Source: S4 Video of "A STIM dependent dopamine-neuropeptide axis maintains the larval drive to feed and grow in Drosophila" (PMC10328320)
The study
The authors study Drosophila larvae lacking STIM, a calcium sensor protein of the endoplasmic reticulum, and ask how STIM in neurons relates to larval feeding and growth.

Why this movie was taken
It is one of a set used to count mouth hook contractions, a measure of feeding, in wild-type (Canton-S) and STIM null mutant (STIM KO) larvae at two ages. This one is a STIM KO larva, 82-84 h after egg laying; the companion movies show wild type at the same age and both genotypes at 70-74 h. For this assay, 1-3 larvae are placed in a drop of 2% yeast solution in a petri dish and filmed for 30 s on a stereo microscope; contractions are counted by eye. Single panel, colour view, no fluorescent marker. Scale bar 2.0 mm. The file has 100 frames; no clock is printed, and the frame interval and whether the file covers the full 30 s are not stated.

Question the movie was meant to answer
Do the mouth hooks of a STIM KO larva of this age move, and if so how often?

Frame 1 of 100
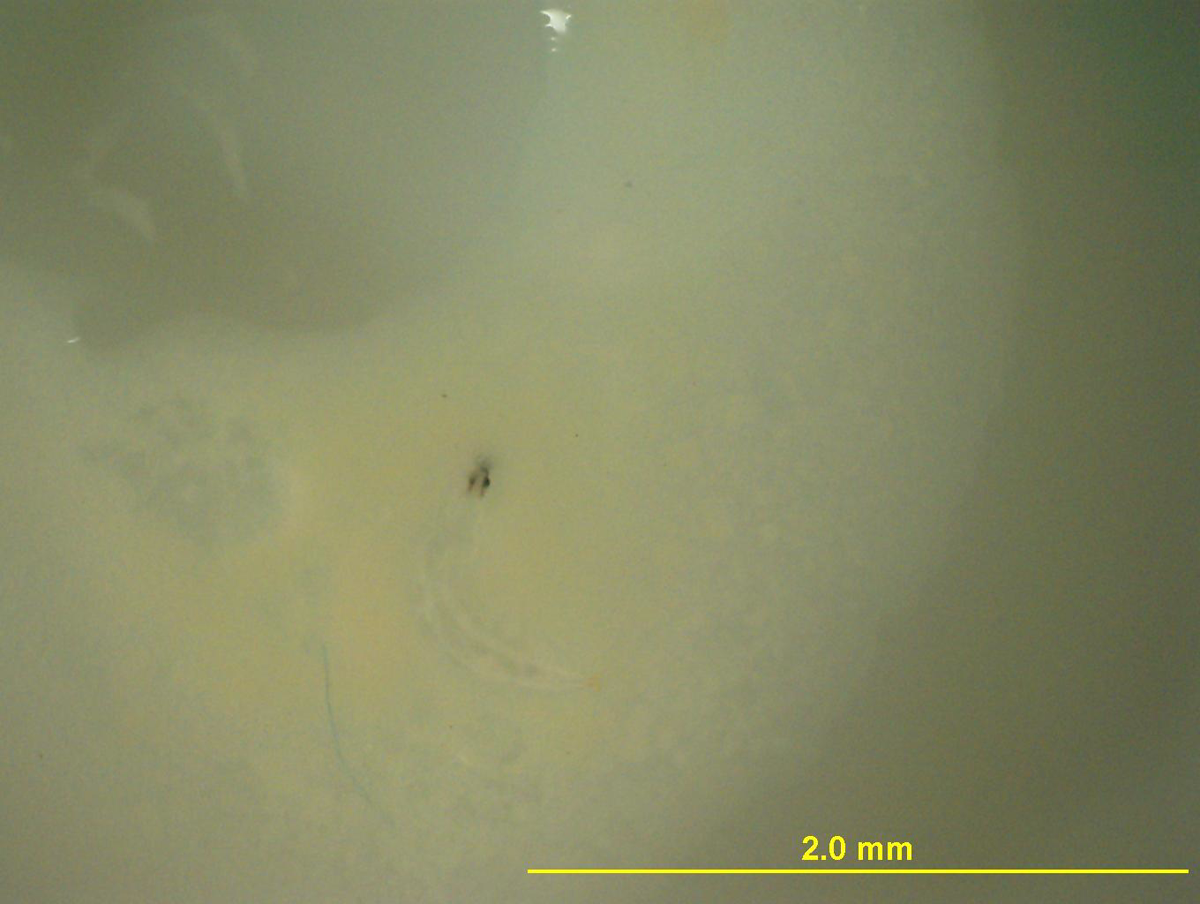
The subject is the feeding apparatus of a STIM KO larva immersed in dilute yeast. A fly larva feeds with a pair of hardened, pigmented mouth hooks hinged to the front of the cephalopharyngeal skeleton. Elevator and depressor muscles swing the hooks, protractor muscles tilt and push the whole skeleton, and cibarial dilator muscles pump food inward; the motor neurons and rhythm generators for these movements lie in the subesophageal zone (PMC4529123). A stroke therefore moves the whole head skeleton as well as the hooks. In the companion movies it folds and shortens the visible skeleton by roughly 20-50% within a few frames and then springs back.

STIM senses falling calcium in the endoplasmic reticulum and opens Orai channels in the plasma membrane, so its loss should impair store-operated calcium entry. That could weaken neuronal excitability or neuropeptide release, but a whole-animal null also lacks STIM in muscle and gut, so this larva alone cannot locate a defect.

Here the head skeleton stands out because its cuticle is pigmented, while the soft tissue is almost transparent. Its two dark prongs point back into the body and are the rear arms of the skeleton; the hooks belong to the fainter part ahead of them, which is seen end-on or out of focus. The faint C-shaped band behind is the whole curled trunk, ending in two pale tail spiracles. The feeding tool is present, so its gross absence is not the problem, but one frame cannot tell whether it is paused or mid-stroke.

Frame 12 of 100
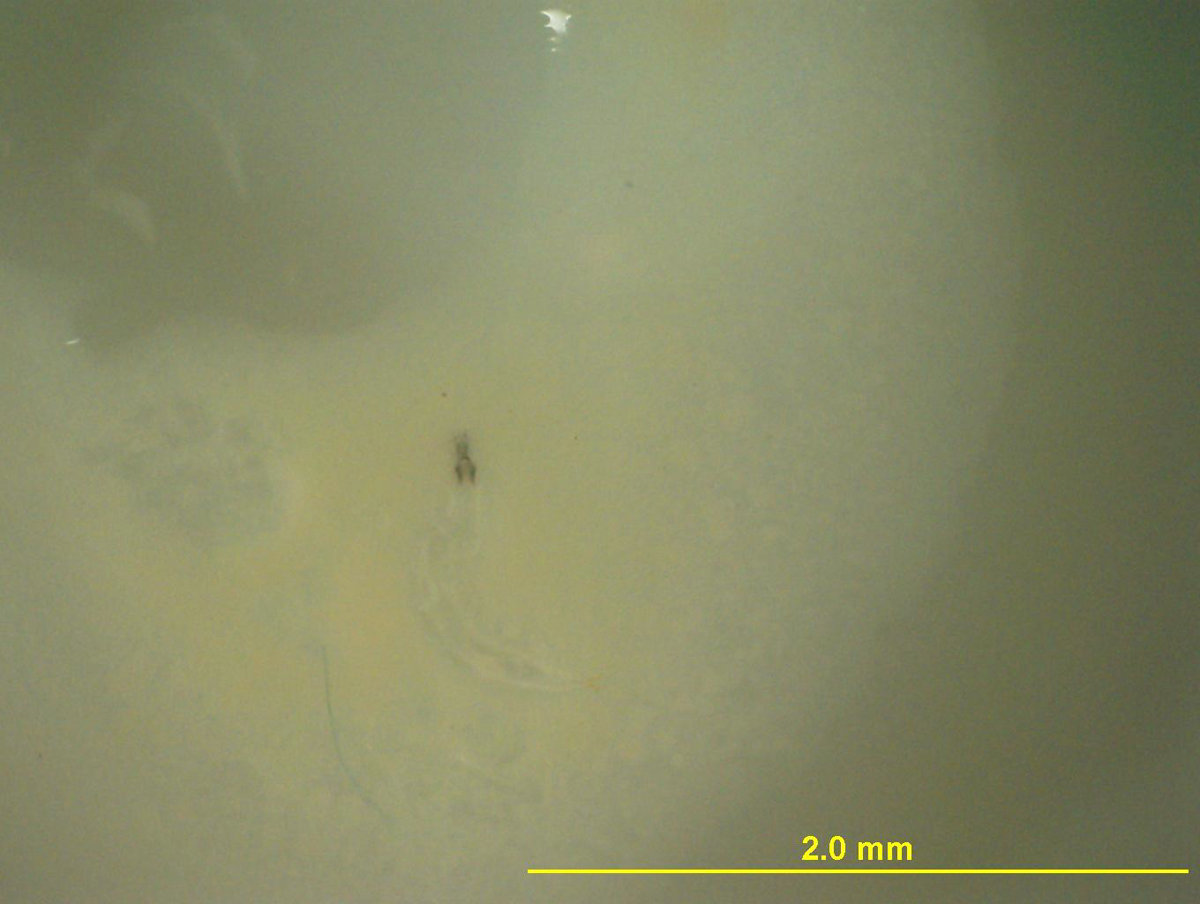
The STIM KO larva is alive and begins to uncurl, swinging and extending its head in one gradual reorientation rather than a feeding rhythm. The head skeleton rolls from an oblique view to a nearly symmetrical one, turns about 15° and moves about 0.07 mm forward and toward the outer side of the body's curve. The tail spiracles stay within 0.01 mm of their place, so the head-to-tail distance grows from about 0.70 to 0.77 mm while the curled trunk opens a little. Contraction of body-wall and head muscles on an almost stationary tail probably accounts for this, so some motor output persists without STIM.

The front part, which carries the hooks, comes steadily into view over the first nine or ten frames, and the skeleton looks about 40% longer; either protraction or the head levelling could do this. No quick fold and return is evident in any consecutive frame, so I would not count a contraction yet, and with the frame interval unknown, no rate follows.

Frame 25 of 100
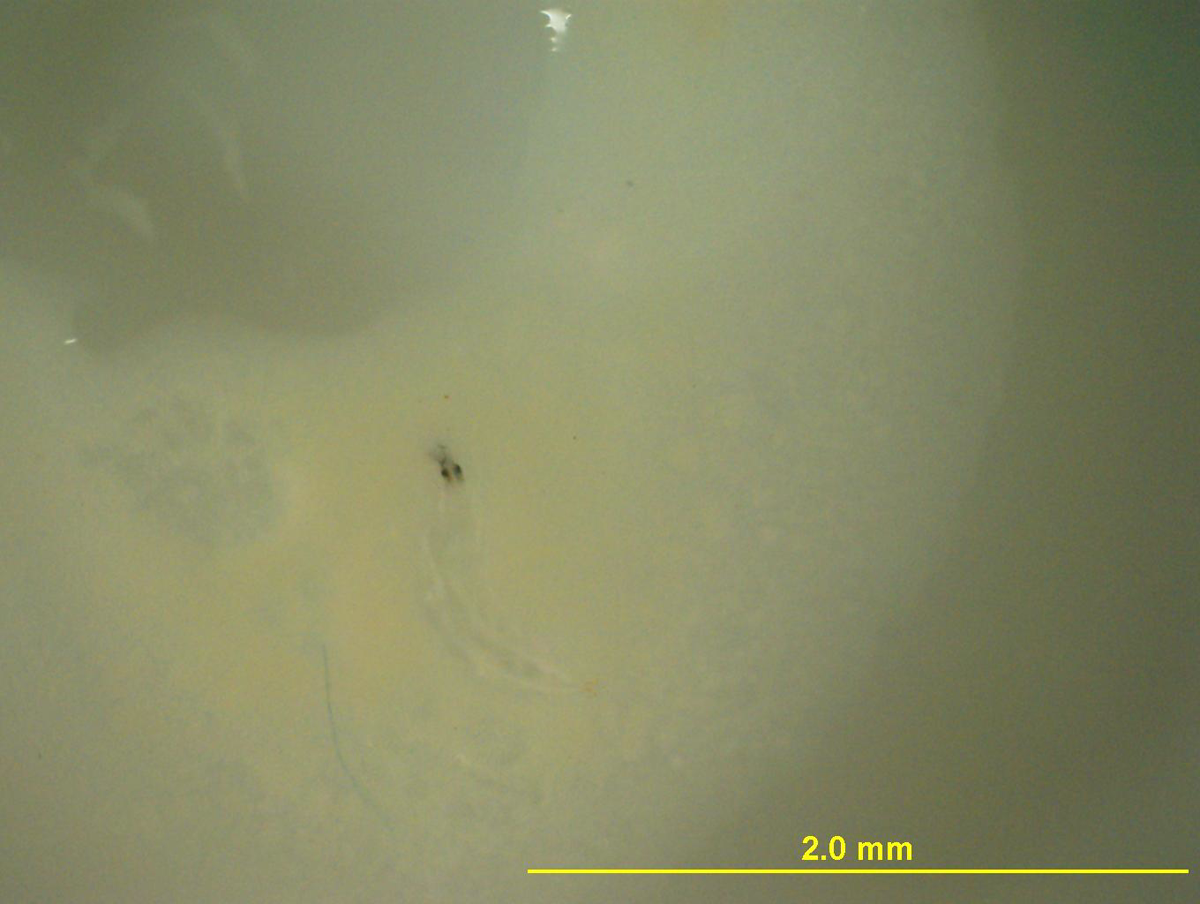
The STIM KO larva turns its head slowly outward and draws its head skeleton back, still without repeated feeding strokes. The skeleton tilts by about 20° toward the outer side of the body's curve and shifts about 0.05 mm, mostly sideways. It draws back and shortens in view by about a fifth until the frame before last, its rear arms becoming compact dark spots, and then starts to reach forward again. The tail moves only about 0.01 mm, so uneven contraction of head and anterior body-wall muscles probably turns and pitches the head.

Feeding strokes also tilt and foreshorten the whole skeleton, so foreshortening alone does not exclude one. The speed does argue against it: this shortening is spread over about a dozen frames, whereas strokes in the companion movies typically begin within one to five frames and visibly fold the hooks. A weak, incomplete contraction remains possible.

The whole animal, from head tip to tail spiracles, is only about 1 mm long. In the companion movie, wild-type larvae of this age are about 3.5 mm. Poor feeding could limit growth, but the size alone does not identify the cause.

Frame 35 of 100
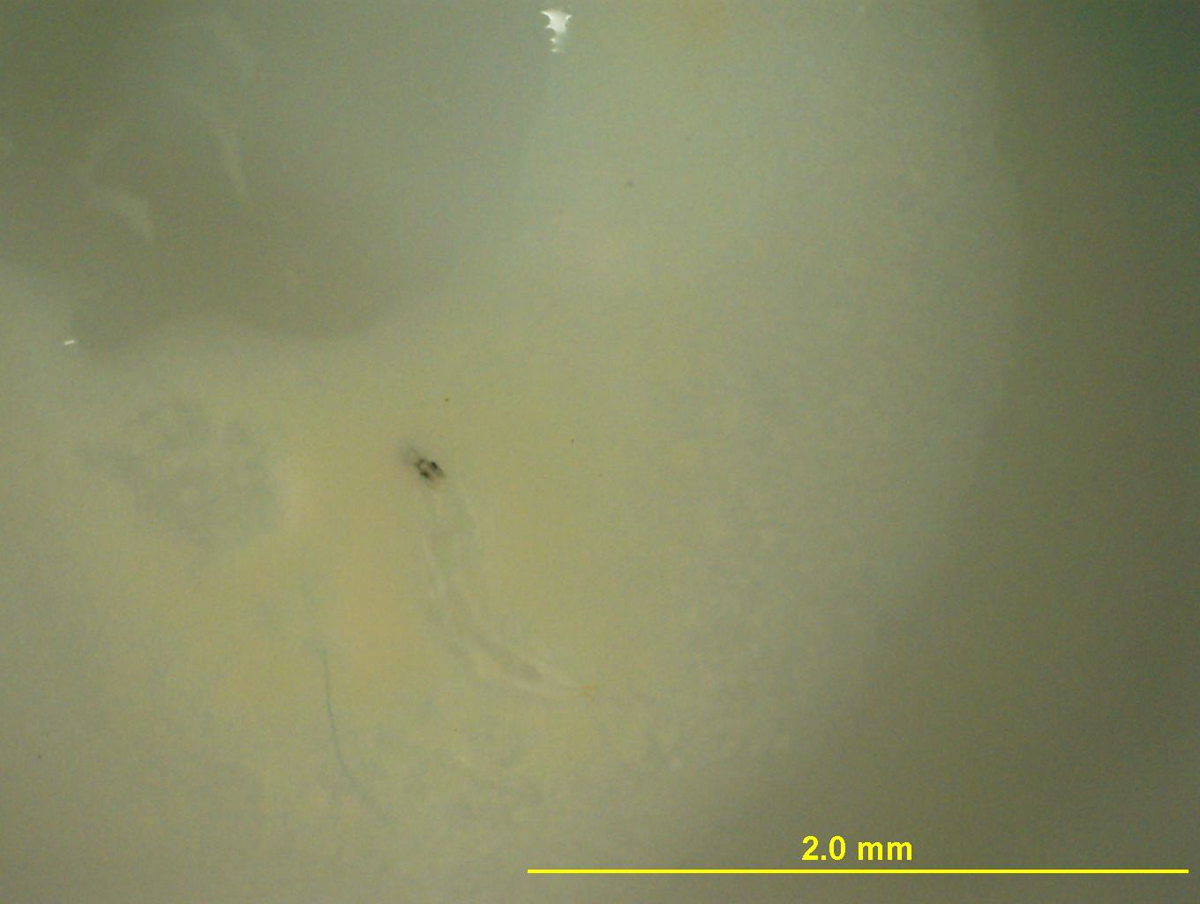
The STIM KO larva continues the same slow head turn and makes one shallow reach and withdrawal, too slow and small for me to count as a feeding stroke. The head skeleton swings by roughly another 25° toward the outer side of the body's curve and shifts about 0.06 mm sideways. Meanwhile its front part reaches forward by about 0.02 mm during the first half of the interval and draws back by a similar amount in the second half. Nearby specks and the tail move only about 0.01 mm, so flow in the yeast drop is an unlikely cause. The trunk keeps uncurling, and muscles on the outer side of the front segments probably shorten more than those on the inner side.

In other larval work, the one-sided contractions that turn the animal are generated by thoracic segments of the nerve cord (PMC4446794), whereas mouth-hook movement, pumping and the head tilt used in feeding are driven from the subesophageal zone (PMC4529123). This larva could therefore retain one output while the other is weak or paused. The shallow reach could be head pitch during the turn or a feeble, incomplete stroke, and the two cannot be separated here.

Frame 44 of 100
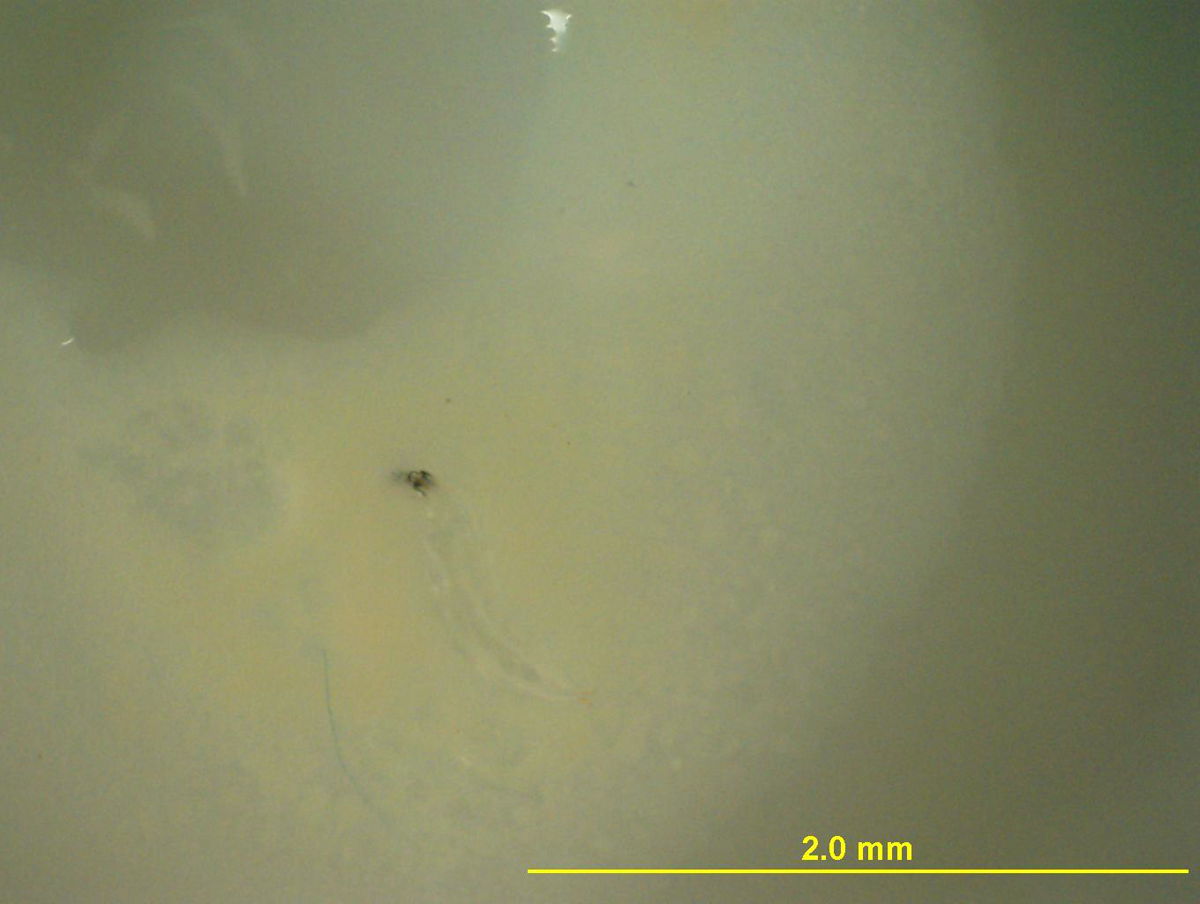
The STIM KO larva keeps bending its head the same way and still makes no clear feeding stroke. The head skeleton swings roughly another 25° toward the outer side of the body's curve, so its front part now points almost across the front of the trunk. The head also moves about 0.045 mm, largely rearward, and the tail slides back by about 0.025 mm, leaving the head-to-tail distance unchanged. The whole animal has therefore slipped backward a little while its front segments shorten more on the outer side.

The front part, probably including the hooks, darkens and reaches out slightly about midway through, then shortens again by about 0.01 mm, and one rear arm now projects separately from the rest. The skeleton has therefore probably rolled toward a side view; the change is shallow and I see no quick fold of the hooks. The muscles can thus hold and extend a bend without STIM, which makes complete paralysis unlikely, but it does not show whether the feeding rhythm is lost or only paused.

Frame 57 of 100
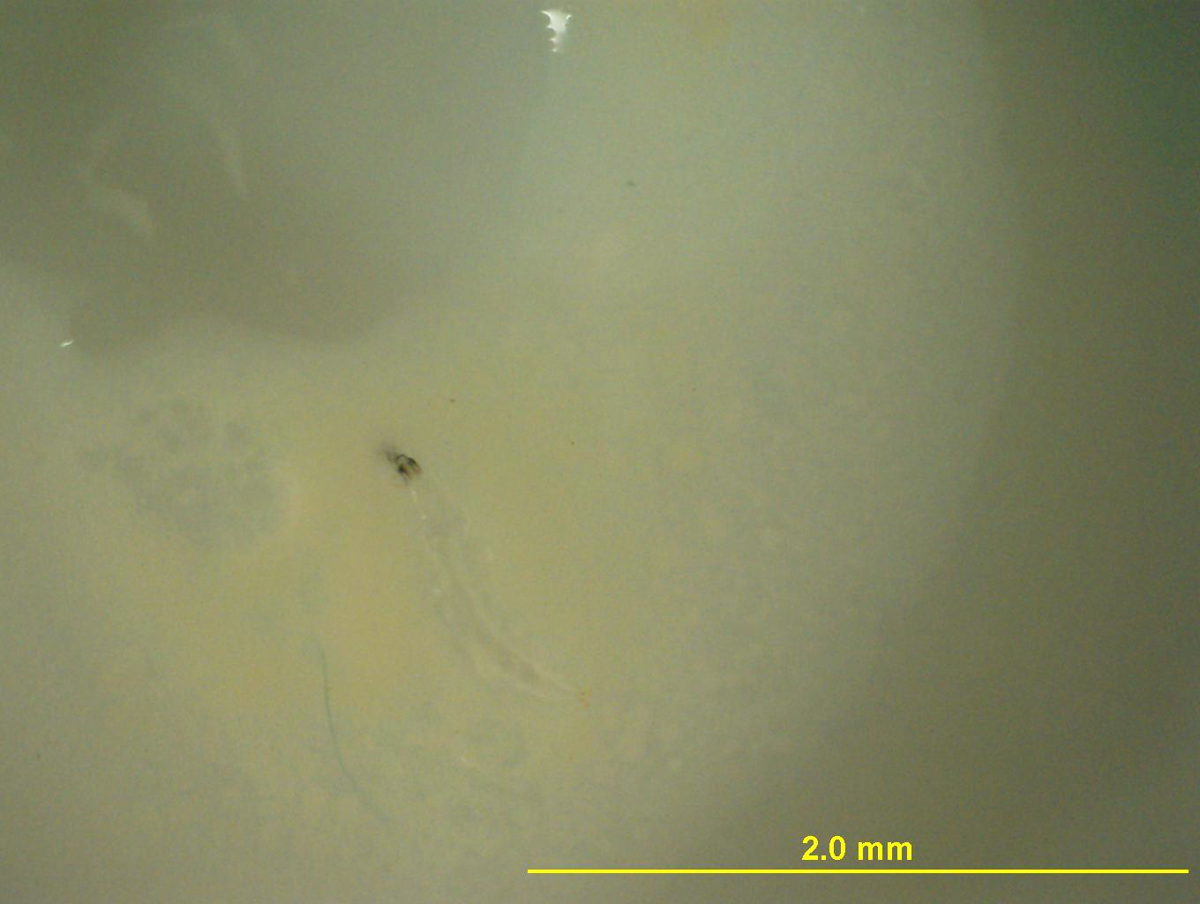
The STIM KO larva now partly undoes its head bend and stretches forward, the first clear reversal of its turn, but still without a distinct feeding stroke. After a brief hold, in which the skeleton shortens slightly, the head swings back roughly 25° toward the trunk's long axis and advances about 0.06 mm. The tail stays anchored and the head-to-tail distance rises from about 0.83 to 0.89 mm, but the length along the body hardly changes, so the larva is mainly uncurling rather than growing longer. A fine bright line behind the head, probably an air-filled trachea, becomes straighter as this happens. The muscles that held the bend have probably relaxed. Because a larva is a fluid-filled hydrostat, pressure from other contracting body-wall muscles could then help push the head forward.

The rear arms turn along with the front part. A feeding stroke would also move them, so it is the slow, single course and the absence of hook folding that argue against one. Bending and recovery show that the larva can alternate muscle activity without STIM.

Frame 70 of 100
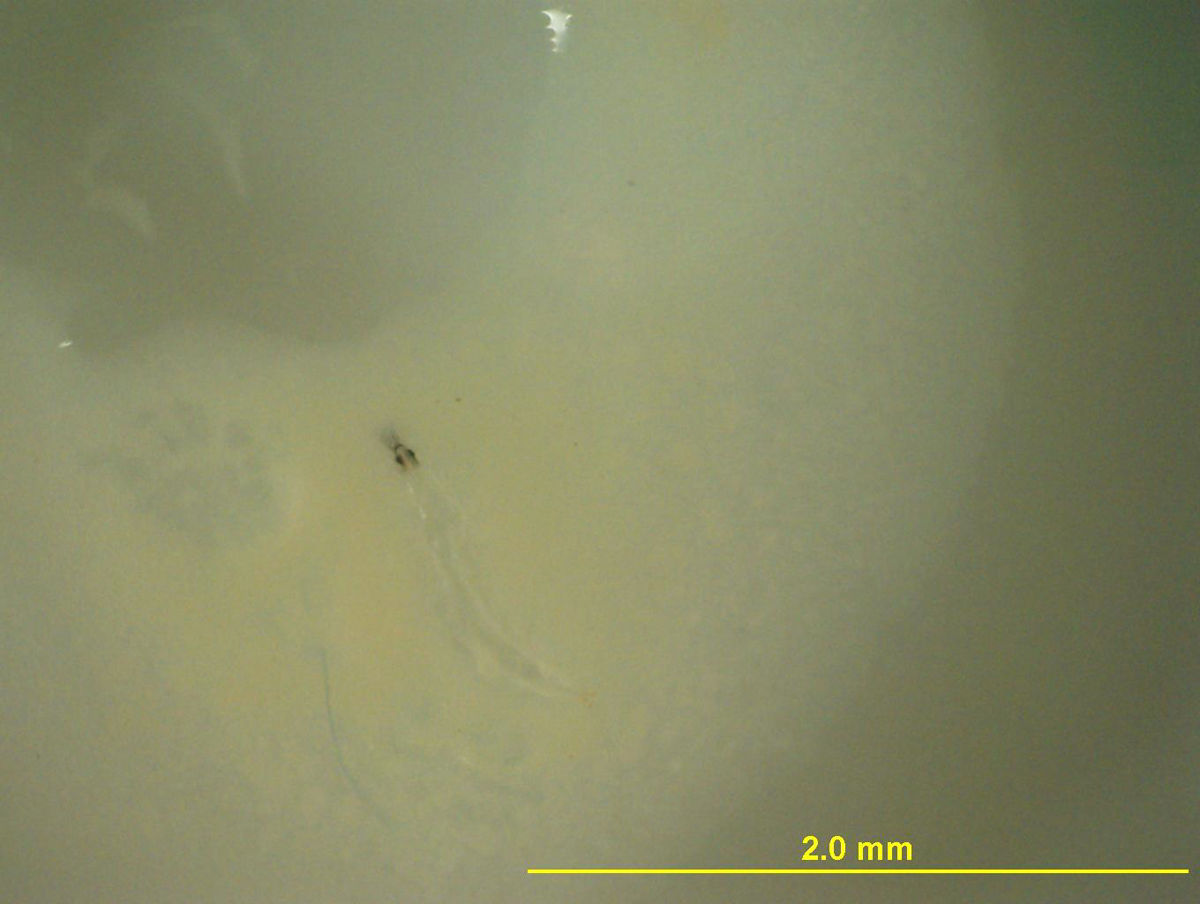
The STIM KO larva finishes undoing its head bend, with still no distinct feeding stroke. The head skeleton swings about another 15°, bringing it nearly in line with the front of the trunk, and advances about 0.03 mm, about half as far as before. The skeleton also rolls gradually, so its two rear arms now flank a paler centre almost symmetrically, much as they did early in the movie. Front-segment muscles on the two sides have therefore probably returned to similar tension, letting the head settle into a straighter posture.

The front part stays extended in this straighter view, but it is faint, so a small hook movement at the hinge could be missed. The paler tissue between the arms probably includes the pharynx, and it shows no clear opening and closing that would suggest pumping. One slow bend and recovery, without feeding strokes beside it, fits a feeding rhythm that is weak or paused while posture control persists. It does not show that losing STIM is the cause.

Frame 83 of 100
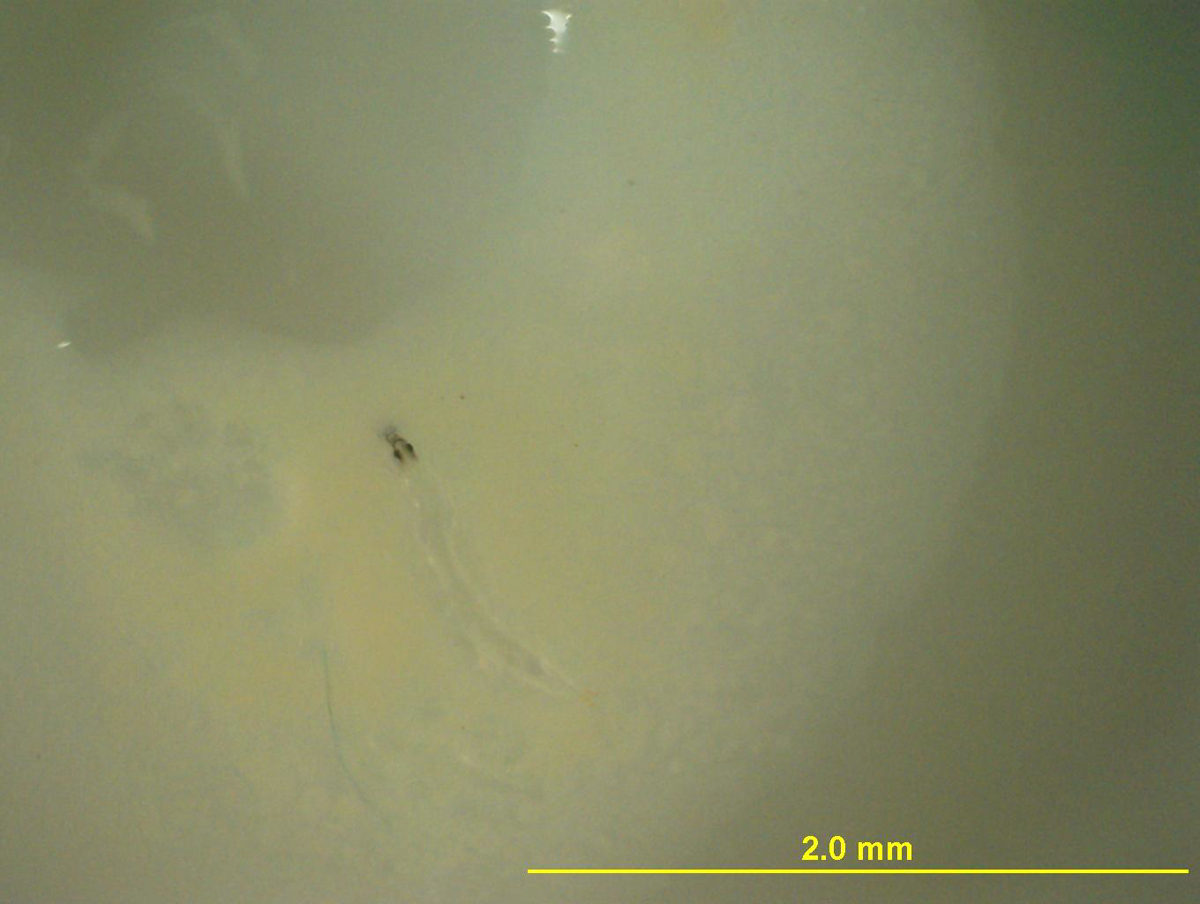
The STIM KO larva now holds its head almost straight and makes only a slow forward creep with a small change in head pitch, again without a feeding stroke. The rear of the head skeleton and the air-filled line behind it move forward together by roughly 0.02 mm while the tail stays anchored, so the body-wall muscles are probably still easing the front segments out. A nearby speck drifts about half as far in a different direction, so some of this shift may be passive.

The rear arms now look like an open fork and the front part, probably including the hooks, is darker and better resolved. The head levelling into focus explains this more simply than hook protraction, because the front tip hardly advances. Even with the hook region clearer, I see no extension and return, which strengthens the case for a feeding rhythm that is paused or very weak here, though faster or smaller strokes could be missed.

